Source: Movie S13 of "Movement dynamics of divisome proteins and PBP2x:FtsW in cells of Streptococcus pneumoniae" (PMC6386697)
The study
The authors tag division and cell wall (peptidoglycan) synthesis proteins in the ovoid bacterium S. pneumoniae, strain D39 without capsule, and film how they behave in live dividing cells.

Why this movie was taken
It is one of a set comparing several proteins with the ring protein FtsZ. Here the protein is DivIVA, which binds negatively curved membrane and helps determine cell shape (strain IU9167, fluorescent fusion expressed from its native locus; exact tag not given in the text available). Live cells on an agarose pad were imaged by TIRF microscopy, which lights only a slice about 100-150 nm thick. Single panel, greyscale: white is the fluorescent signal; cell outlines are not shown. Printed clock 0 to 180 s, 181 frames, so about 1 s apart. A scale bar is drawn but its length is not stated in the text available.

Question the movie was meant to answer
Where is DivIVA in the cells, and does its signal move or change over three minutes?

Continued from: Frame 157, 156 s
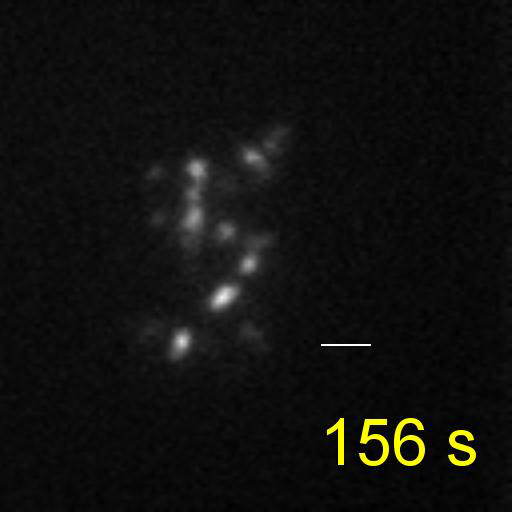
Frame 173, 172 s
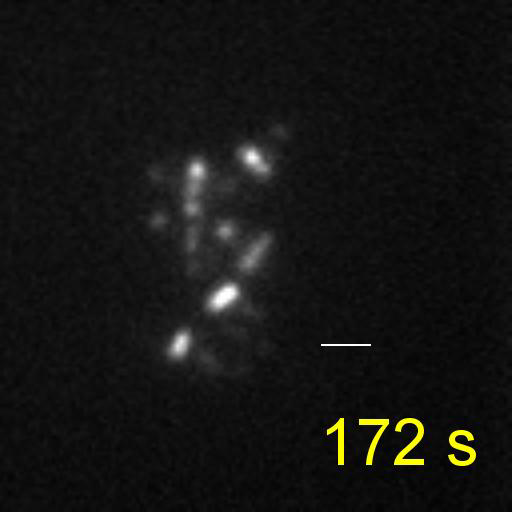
DivIVA's loose fraction again spreads faintly below the two lowest scaffolds, probably over the membranes of the two cells they belong to. Below the strongest scaffold, a single patch disperses by 159-161 s, weak foci flicker at 164-169 s, and by 172 s they lie in a faint, incomplete ring that touches both scaffolds. A single frame of so few foci cannot show one cell's outline: averaged over this interval and earlier ones, the haze forms two lobes with a dimmer gap between, one reaching out from each scaffold and running across that scaffold's axis. That is how the halves of two separate late-dividing cells would look. The opposite flank of the lowest scaffold holds little by then.

The aligned upper segments fill almost continuously by 167 s, then become a thinner chain of foci reaching further toward the strongest scaffold. No focus can be followed along it, so stepwise filling of existing sites fits better than treadmilling.

DivIVA in the short bar shifts between a focus, two foci and a full bar. The uppermost site dims at 160-161 s but is a bright bar at 172 s, again arguing against steady bleaching. Both lowest scaffolds stay anchored.

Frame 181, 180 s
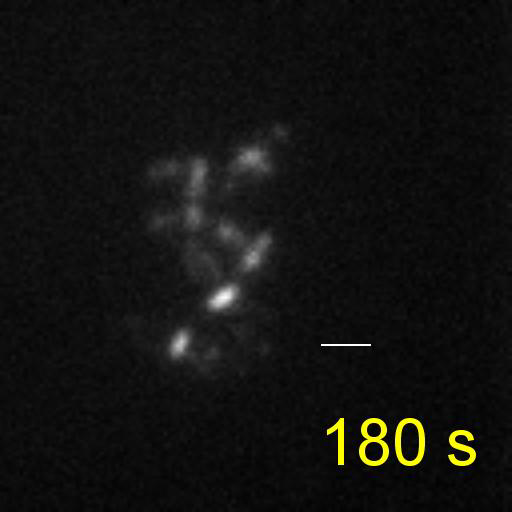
DivIVA ends the movie with its two dense scaffolds still in place while a looser fraction redistributes around weaker sites. In the upper group, the weak foci beside the strip lengthen into two short crosswise arms by 180 s. Each arm leaves the body of one of the two aligned segments and ends where a weak focus has recurred for most of the movie. Side walls meeting a single septum would join the strip at its two ends, so the arms fit better as DivIVA along two adjacent cells, each with its own septum, though outlines would be needed to decide. The strip itself is near its dimmest, and its lower chain dissolves into a cloud near the strongest scaffold.

DivIVA at the uppermost site dims within a second of 172 s, brightens briefly at 176 s, then spreads into an irregular patch. The faint signal beside the lowest scaffolds breaks into flickering foci.

Over three minutes, DivIVA shows fixed sites with fluctuating occupancy, probably through diffusion and reversible capture, one site (the central patch) that loses more than half its signal, and no visible treadmilling-like travel. Subunit exchange inside the stable scaffolds remains untested here. In Bacillus subtilis, bleached DivIVA at a pole or septum recovers mostly within minutes (PMC3927310), so a steady patch need not be a static one.

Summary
DivIVA marks fixed membrane sites, probably septa and poles. It holds dense scaffolds at two of them throughout (0-180 s), while looser protein gathers and disperses elsewhere. Small clusters beside the scaffolds mostly last one to a few seconds, fitting diffusion and reversible capture, though movement through the TIRF slice could look similar.

The strong upper bar weakens by 27 s relative to the strongest scaffold; a second stretch in line below it then comes and goes. The uppermost site starts as weak foci and repeatedly fills and thins. The central patch changes most lastingly: it drops at 64-70 s, just as the short bar beside it brightens by about half, and by 150 s holds less than half its signal of 40-60 s. The two lowest scaffolds lose about a fifth over that time.

Three imaging effects matter. Faint signal is cut off in the first 20-30 s, so the early rise in haze is not recruitment; the StkP movie shows a similar early background rise. A few whole frames (63 and 108 s) are about a tenth brighter. The moving black margins suggest the frames were aligned, so positions are reliable only relative to one another.

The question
The movie answers this partly. DivIVA concentrates in compact patches or bars, with fainter signal on nearby membrane; other work finds it at midcell and poles in this species (PMC3983041). The two lowest scaffolds keep their separation and tilts. Elsewhere DivIVA's signal clearly changes within seconds (18-20, 104-107 and 151-152 s). I saw no sustained directional travel. In the paper's FtsZ movie some rings show slanted streaks in space against time, with patterns that persist for 8 s while shifting; DivIVA's bands show little or none of this. The comparison is limited, because not every FtsZ ring shows it. Without outlines I can't confirm which sites are septa, and steady brightness doesn't exclude subunit exchange: in Bacillus subtilis, bleached DivIVA recovers mostly within minutes (PMC3927310).

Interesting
1. DivIVA's two steadiest scaffolds are short and dense (second-scale variation about 7-9% of the mean), while the longer, patchier sites vary by about 11-16%. Retention might strengthen as septa close and membrane curvature sharpens. Confidence is low, because few sites are visible, stage is unknown, and the strongest scaffold is partly saturated. Imaging outlines with FtsZ, then measuring photobleaching recovery by division stage, would test it.

2. DivIVA's haze around the two lowest scaffolds averages into separate lobes across each scaffold's axis, with a gap between. This fits two late-dividing cells with mobile DivIVA in their halves; the rounded outlines at 114 and 172 s are probably chance arrangements of foci. I'm fairly confident of the lobes, less so of the cells. A membrane dye with single-molecule tracking could show this.

3. DivIVA's upper strip is two aligned segments parted by a dip that stays near one place, each flanked by recurring foci that extend into arms at 180 s. Two side-by-side cells with septa and poles would explain it, making the central patch a pole, perhaps one losing DivIVA. I'm moderately confident of the layout, but not of the cause of the loss. Cell outlines and three-dimensional super-resolution imaging could settle it.

